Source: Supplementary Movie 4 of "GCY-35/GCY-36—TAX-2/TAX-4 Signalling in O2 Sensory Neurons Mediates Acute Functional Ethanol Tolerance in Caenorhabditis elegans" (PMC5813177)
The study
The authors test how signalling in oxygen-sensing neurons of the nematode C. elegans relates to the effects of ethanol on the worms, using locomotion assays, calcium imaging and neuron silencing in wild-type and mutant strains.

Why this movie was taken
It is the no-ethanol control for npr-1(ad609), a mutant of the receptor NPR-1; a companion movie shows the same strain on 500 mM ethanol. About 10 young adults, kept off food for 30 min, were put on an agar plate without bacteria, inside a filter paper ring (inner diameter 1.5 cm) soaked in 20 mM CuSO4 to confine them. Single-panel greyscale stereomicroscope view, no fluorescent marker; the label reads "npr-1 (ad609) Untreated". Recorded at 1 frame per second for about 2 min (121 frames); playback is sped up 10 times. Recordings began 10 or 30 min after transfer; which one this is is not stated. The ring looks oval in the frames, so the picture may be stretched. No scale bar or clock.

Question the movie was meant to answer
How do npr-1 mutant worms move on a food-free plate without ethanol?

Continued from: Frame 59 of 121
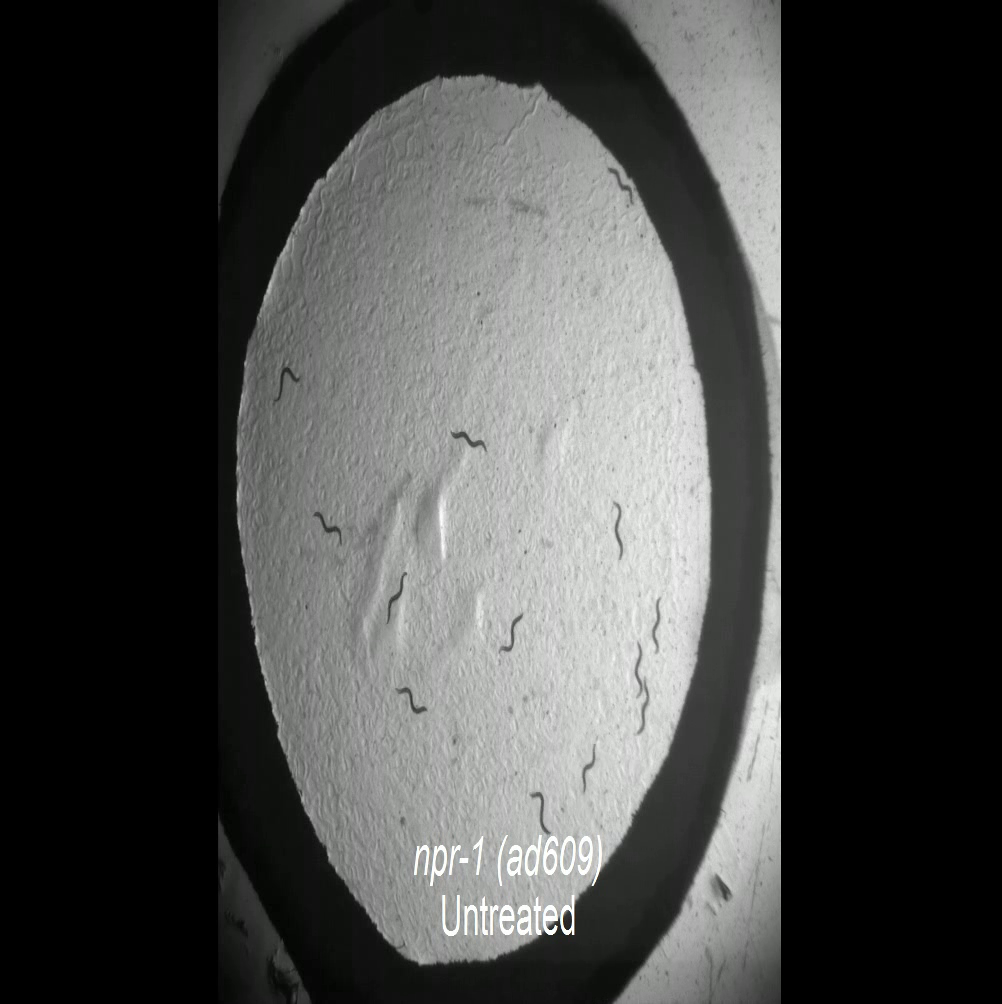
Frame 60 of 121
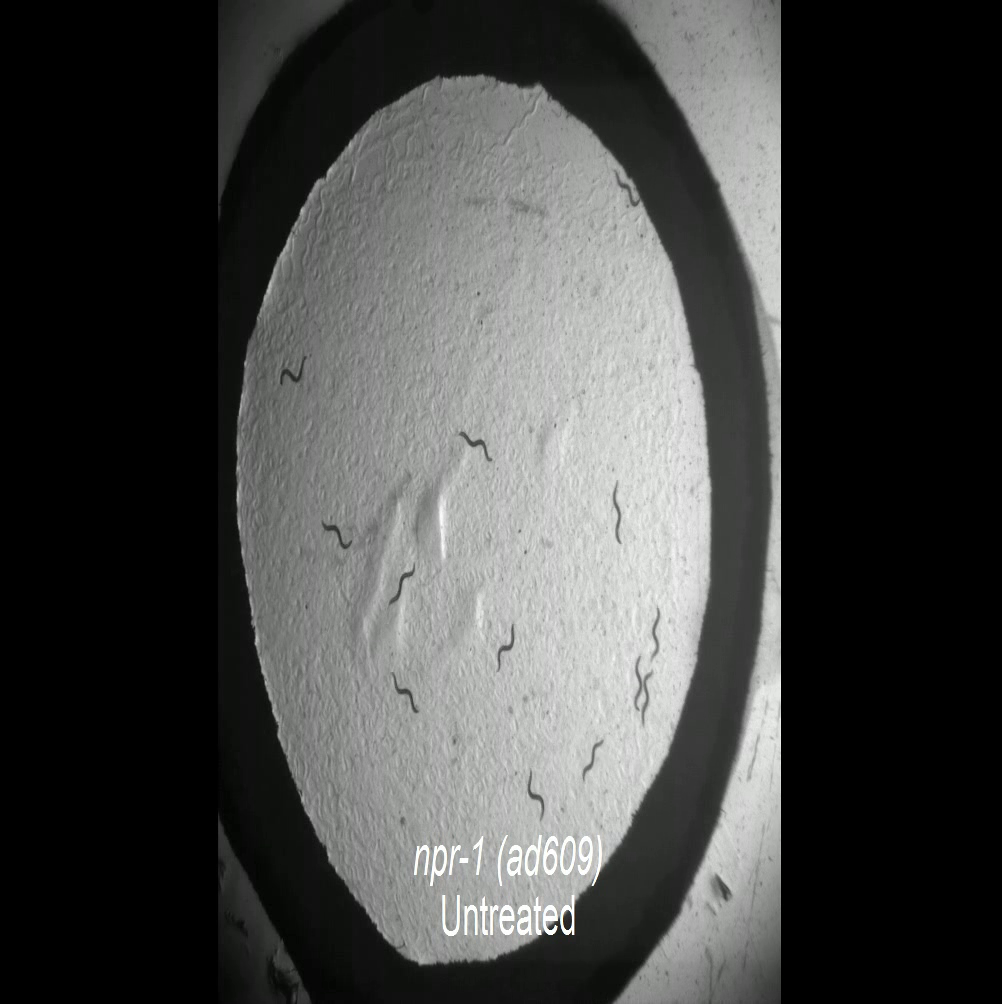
The worms that are backing run the crawling wave in the other direction along the body: bends now start at the tail and travel toward the head. The worm beside the label shows this best. The hook made by its former rear stays almost in place on the agar but is now a mid-body bend, because the body has slid back through it and the tail has straightened past it. In other work, such backing is driven by AVA command interneurons and a separate set of cholinergic motor neurons from those used for forward crawling. The worm is now clear of the lettering, which supports the reversal noted earlier. The worm withdrawing from the copper on the far flank also keeps backing, at close to 0.3 mm/s, so reversals here are as fast as forward runs.

The two worms whose ends overlapped are now sliding alongside each other in opposite directions, and neither has stopped or backed up, so contact has not triggered escape. The far-rim worm edges forward until its leading end curls against the copper-soaked paper; its response is still to come. Other runs cover roughly 0.2–0.3 mm/s, with no loss of drive.

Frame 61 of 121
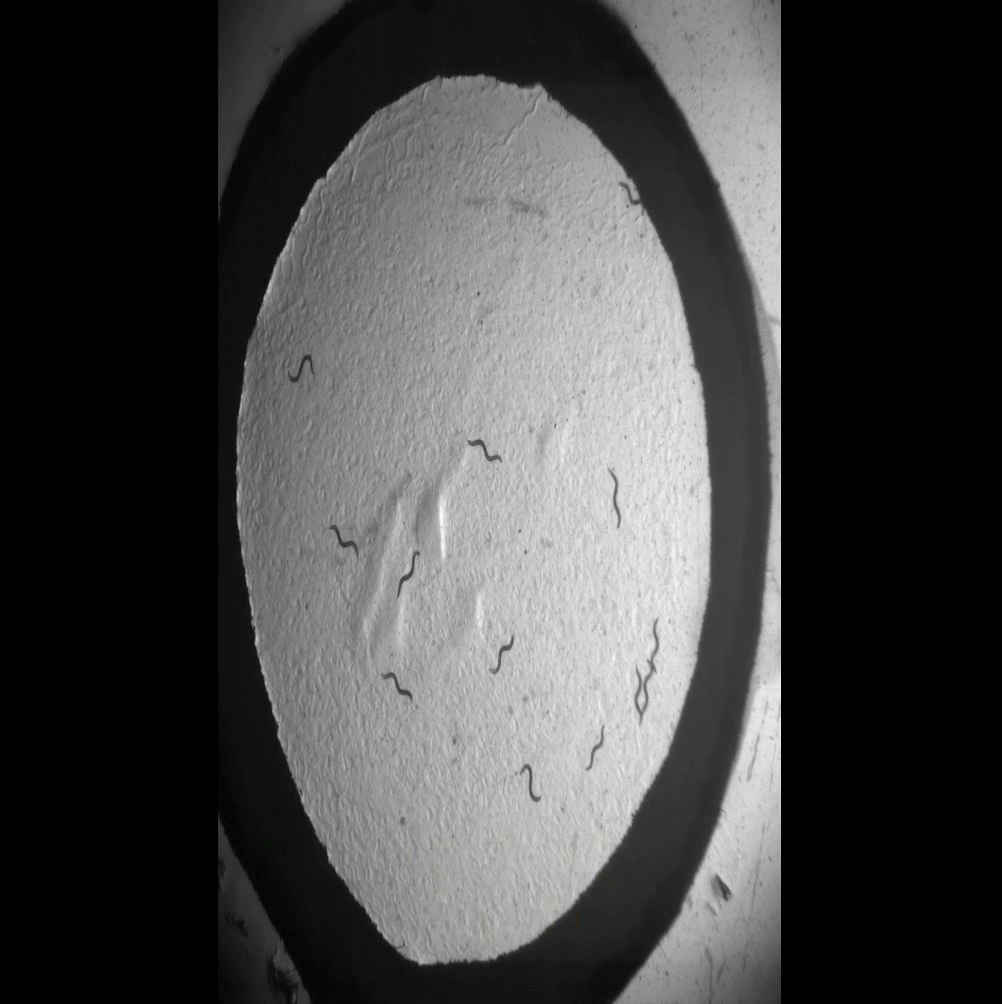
The mutants keep moving at roughly 0.2–0.3 mm/s, with no sign of weakening motor drive. The worm near the label is still backing: its tail now hooks to the opposite side while the head end is drawn along behind. Each tail bend is followed by the opposite one, as expected for an ordinary crawling wave run backward. The worm withdrawing from the copper also continues tail first and has now covered about 2 mm, a long reversal.

The two worms sliding past each other continue in opposite directions. Before they are fully clear, one brings its leading end onto that of an oncoming third, making a brief chain of three. Each still advances, so this looks like crossing traffic rather than clumping, though the new pair's response is still to come.

At the far rim, the worm's leading end gains almost no ground against the copper-soaked paper while its rear catches up, bunching the body. Its drive probably continues against the barrier, and no retreat is visible yet. The lettering has gone, revealing no hidden cluster; about 13 worms are spread across the arena.

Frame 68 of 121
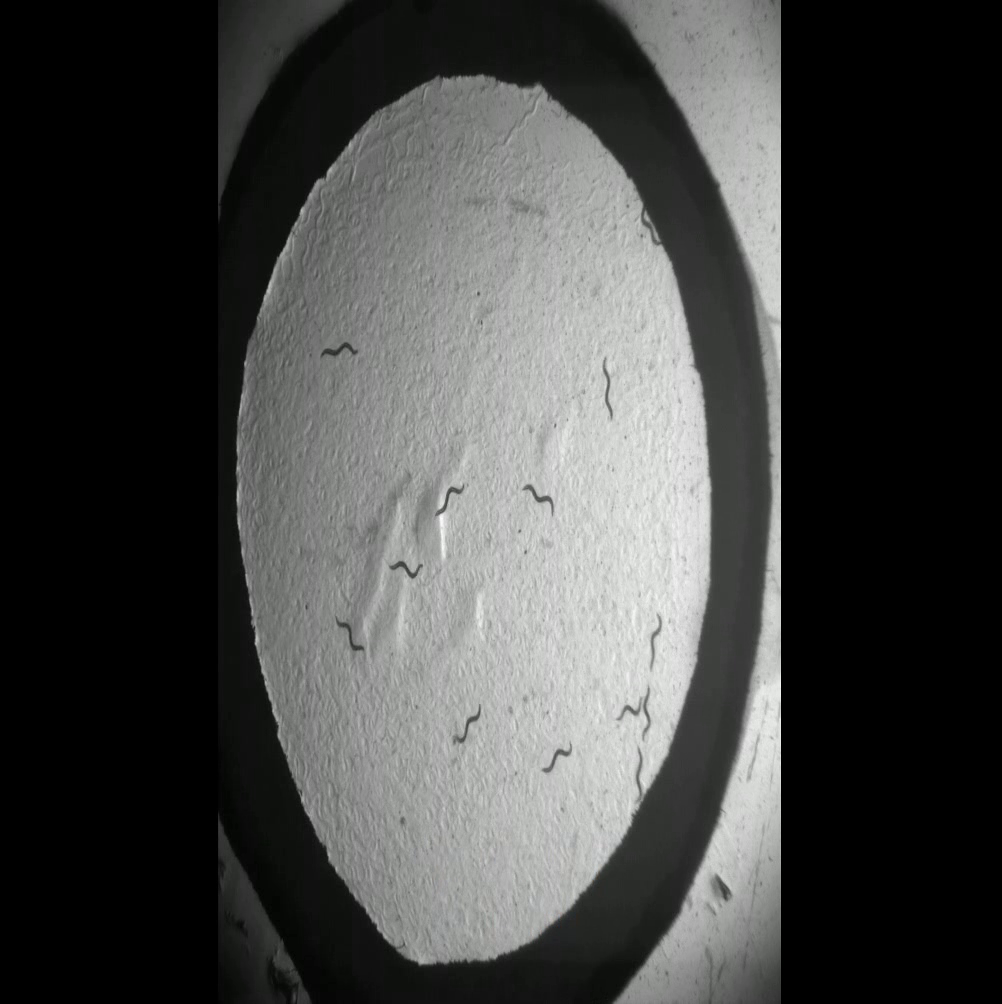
Two mutants now turn long reversals into deep turns. The worm withdrawing from the copper backs for about nine seconds and 2.6 mm in all; then its rim-side end, the head, curls round until the body coils, opens within about a second, and the worm crawls inward head first. The coil forms alone and about 2 mm inside the paper, yet it closes an escape that began at the paper edge. The worm near the label stops backing after nearly 1 mm, folds into a tight J as its head swings round, and leaves on a new course. In other work, deep omega turns tend to follow long reversals, with tyramine from RIM helping to link the two (PMC3614513). Most others make no deep turn, consistent with the wide-ranging search known in worms long off food.

The chain of three separates within about six seconds, but a fourth worm arrives and touches one of them, so the contact reflects crossing traffic. The bunched far-rim worm does not retreat inward; it bends along the paper edge and follows it at about 0.13 mm/s. Uninterrupted open runs hold 0.23–0.29 mm/s, showing no fatigue.

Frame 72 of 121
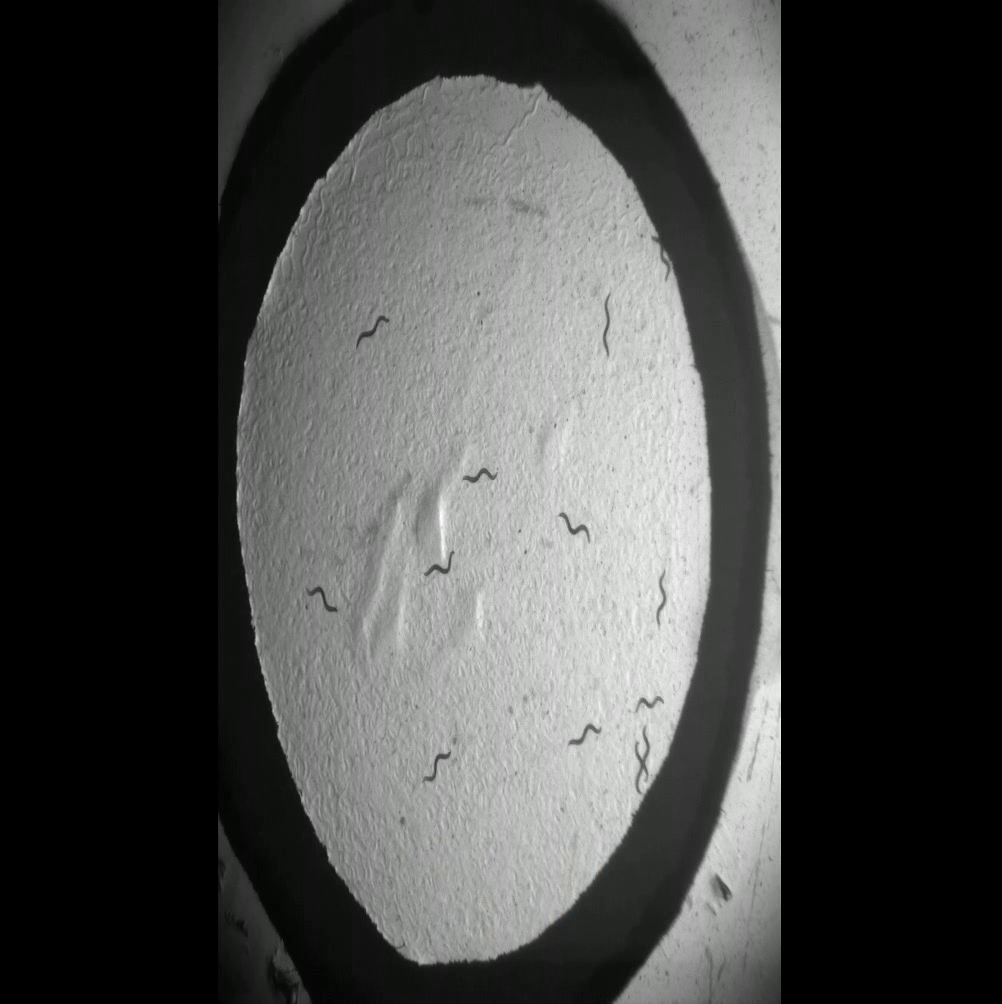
The mutants are in a run-dominated stretch: the eight worms in the open all keep advancing at about 0.25–0.31 mm/s, without a deep turn. Forward command neurons are probably staying active in most animals, with reorienting turns only occasional. Speeds match those at the start, so nothing suggests fatigue about a minute in.

The fourth worm and the one it touched slide apart within three seconds, neither staying nor backing. The second continues down the flank and meets another worm, which first edges toward the copper-soaked paper, stalls for about a second, then seems to draw back slightly along its own track, so the two now lie crossed. This looks like a short reversal, probably driven by copper sensing through ASH, although overlapping bodies make its direction uncertain. Whether they part is still to come.

The worm that had bunched against the copper keeps following the edge, at about 0.16 mm/s, still slower than worms in the open.

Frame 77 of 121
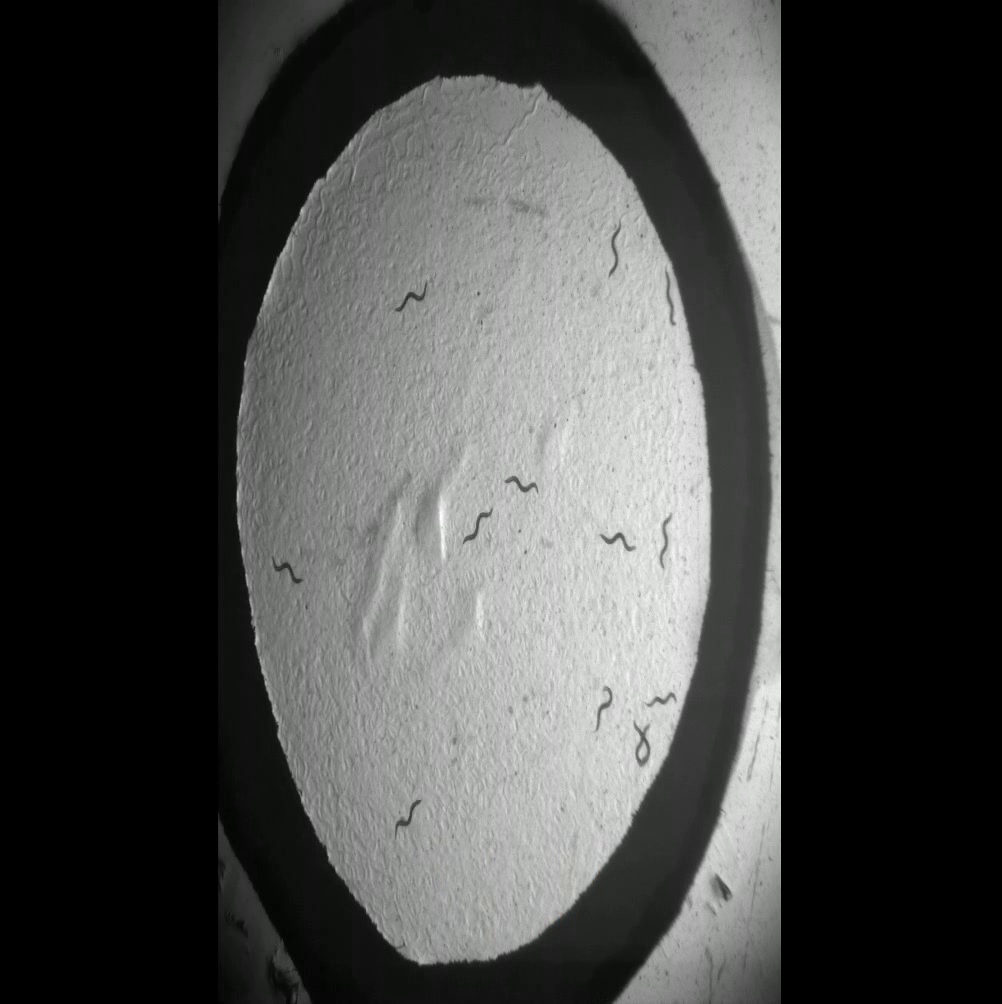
Copper is now shaping what the mutants do near the boundary, while those in the open keep their forward drive. Seven open-arena worms hold 0.25–0.28 mm/s without a deep turn. All appear to halt together for one second, but this is a repeated frame followed by a catch-up step, not a shared pause.

The crossed pair has not parted. Both shift slightly toward the copper-soaked paper, then move back from it together, ending fully overlapped with their rim-side ends touching. Parallel backing triggered by copper is the likeliest reading, though overlapping bodies hide which ends lead. At five seconds or more, this contact outlasts most earlier ones, but two worms sharing a retreat is not yet clumping.

Their neighbour, pointing at the rim, slows to about 0.07 mm/s and nearly stalls before reaching the paper; it may sense copper that has diffused into the agar. Another worm nearby curves its leading end round into a hook without visible backing, either steering or beginning a deep turn.

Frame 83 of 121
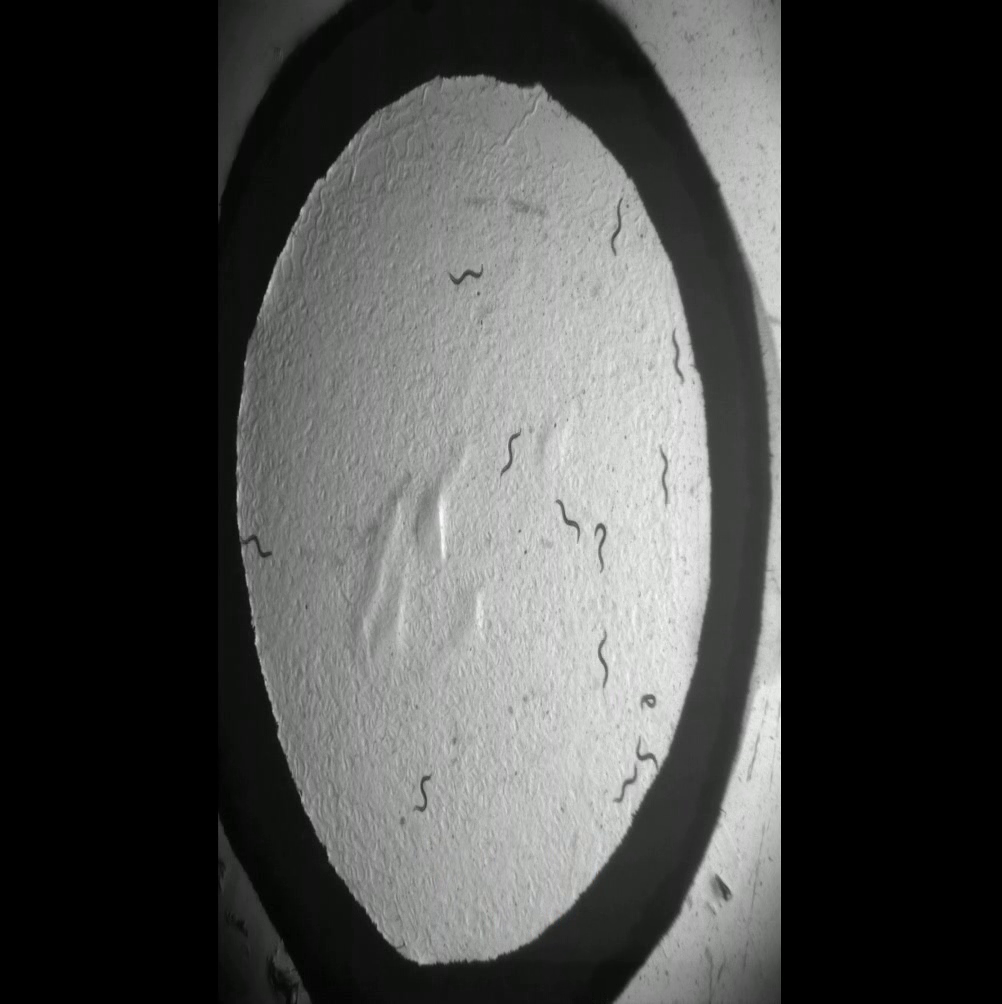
Several mutants now switch from runs to reorientation, and copper is the likely trigger for two near the boundary. The worm that had nearly stalled facing the paper backs away by about 0.6 mm, then coils tightly and is still coiled at the end. That sequence supports copper sensing, with forward drive giving way to reversal and a deep turn. Further along the rim, another worm runs toward the copper, halts short of it and begins sliding back along its track.

In the open, about 3 mm from the paper, a worm slides back by about 0.5 mm, folds into a U and opens within about a second, its body following through the bend. No contact precedes this, and copper is distant, so the same reversal-and-turn program may here be started by internal switching.

The crossed pair untangles, and one worm heads off along the rim, so even this longer contact was not clumping. The hook seen earlier was steering: that worm straightens and runs on. Uninterrupted open runs still cover 0.26–0.30 mm/s, so reorientation, rather than fatigue, explains the slower individuals.

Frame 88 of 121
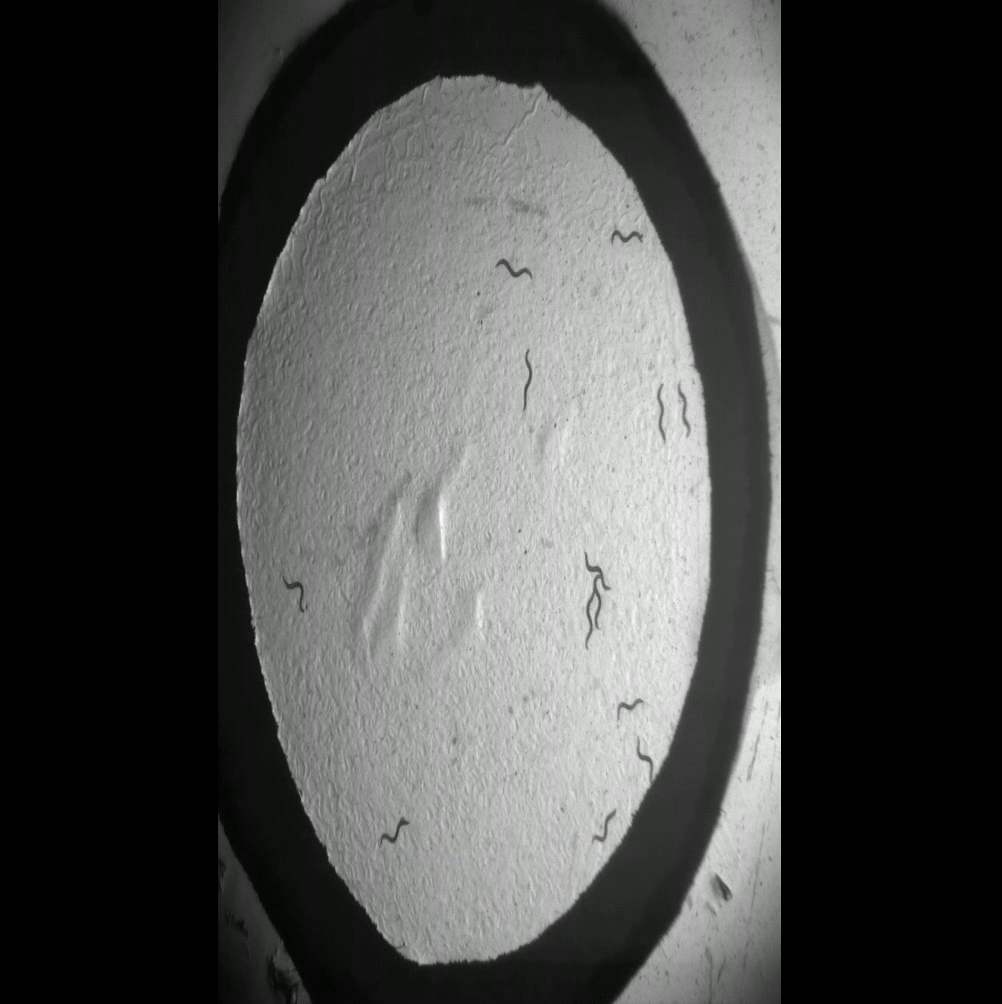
The mutants complete copper-side reorientations and return to forward crawling. The coiled worm opens within about two seconds and crawls inward, another full escape of reversal, deep turn and new run. On the opposite flank, a worm whose leading end has just touched the paper backs straight inward, by about 1 mm so far, so copper contact probably cut its run short. Near the upper flank, another worm slides back about 0.6 mm in all, hooks its rim-side end and swings onto a new heading that still points toward the paper. A neighbour at the rim backs briefly but then returns toward the paper, so one retreat guarantees neither a turn nor an escape.

In the open, the worm that had folded into a U runs head-on into an oncoming worm while a third meets its rear. The first two are sliding past each other; the third's leading end bends across them. Contact is only about three seconds old, so this is not yet clumping. Two rim worms pass without touching.

Uninterrupted runs remain at 0.2–0.3 mm/s; the momentary shared halt is a repeated frame.

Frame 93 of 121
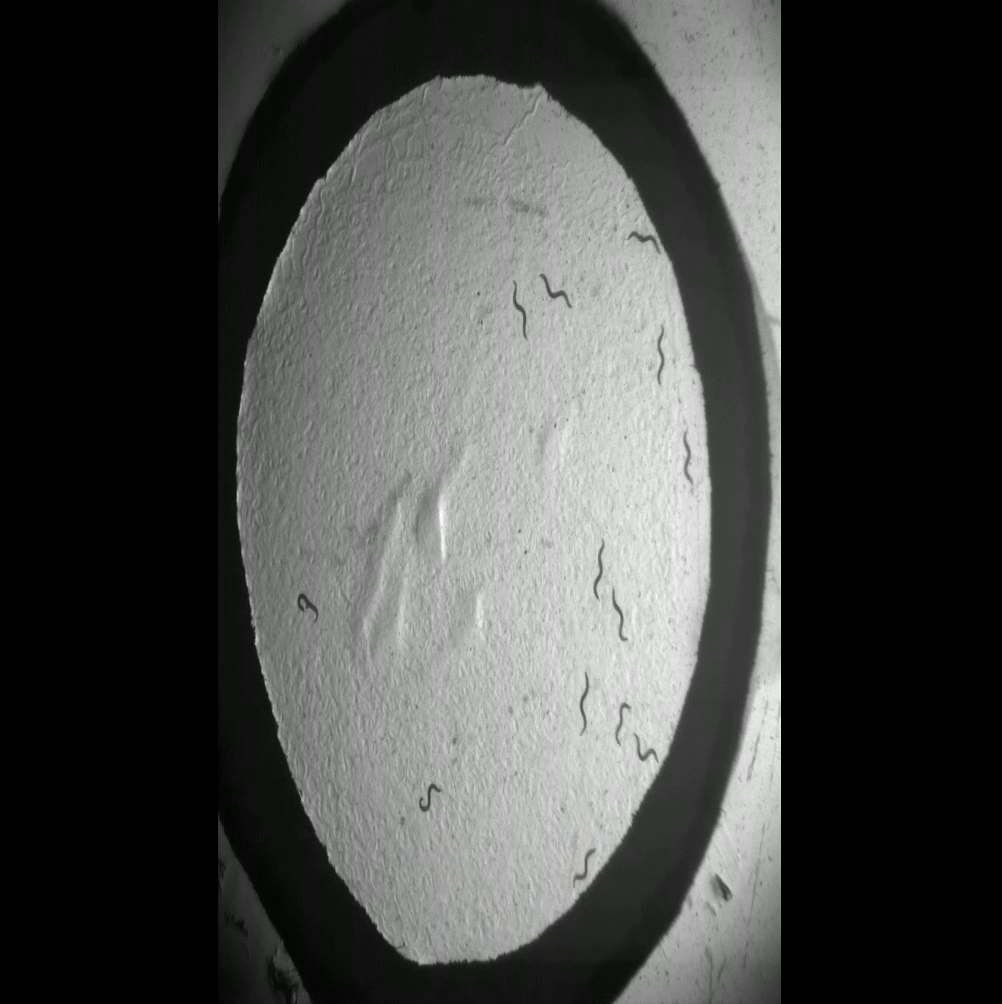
The mutants' longest multi-worm contact of this stretch has broken up. The three touching worms slide apart over about four seconds, two toward one end of the arena and one toward the other, so roughly seven seconds of contact again produced neither clumping nor an obvious escape.

Meanwhile, the worm that touched the paper on the opposite flank finishes a reversal of almost 2 mm and curls its paper-side end, the head, into a tight coil that is still closed after about three seconds. It now lies well clear of the copper and of neighbours, but the coil is the turning phase of that retreat, so copper remains the likely cause. Near the lower end, a second worm that had run to within about 1.6 mm of the paper stops, backs about 1.1 mm and starts to fold, a similar retreat begun without touching the paper.

At the rim, one worm draws its paper-side end back slightly and bunches, then edges outward again: copper avoidance probably competes with forward drive. Its neighbour swings onto a new heading by steering alone. Two worms in the upper arena pass close together without stopping. Open runs stay at 0.24–0.27 mm/s and rim-followers at 0.15–0.2, so locomotor drive is unchanged.

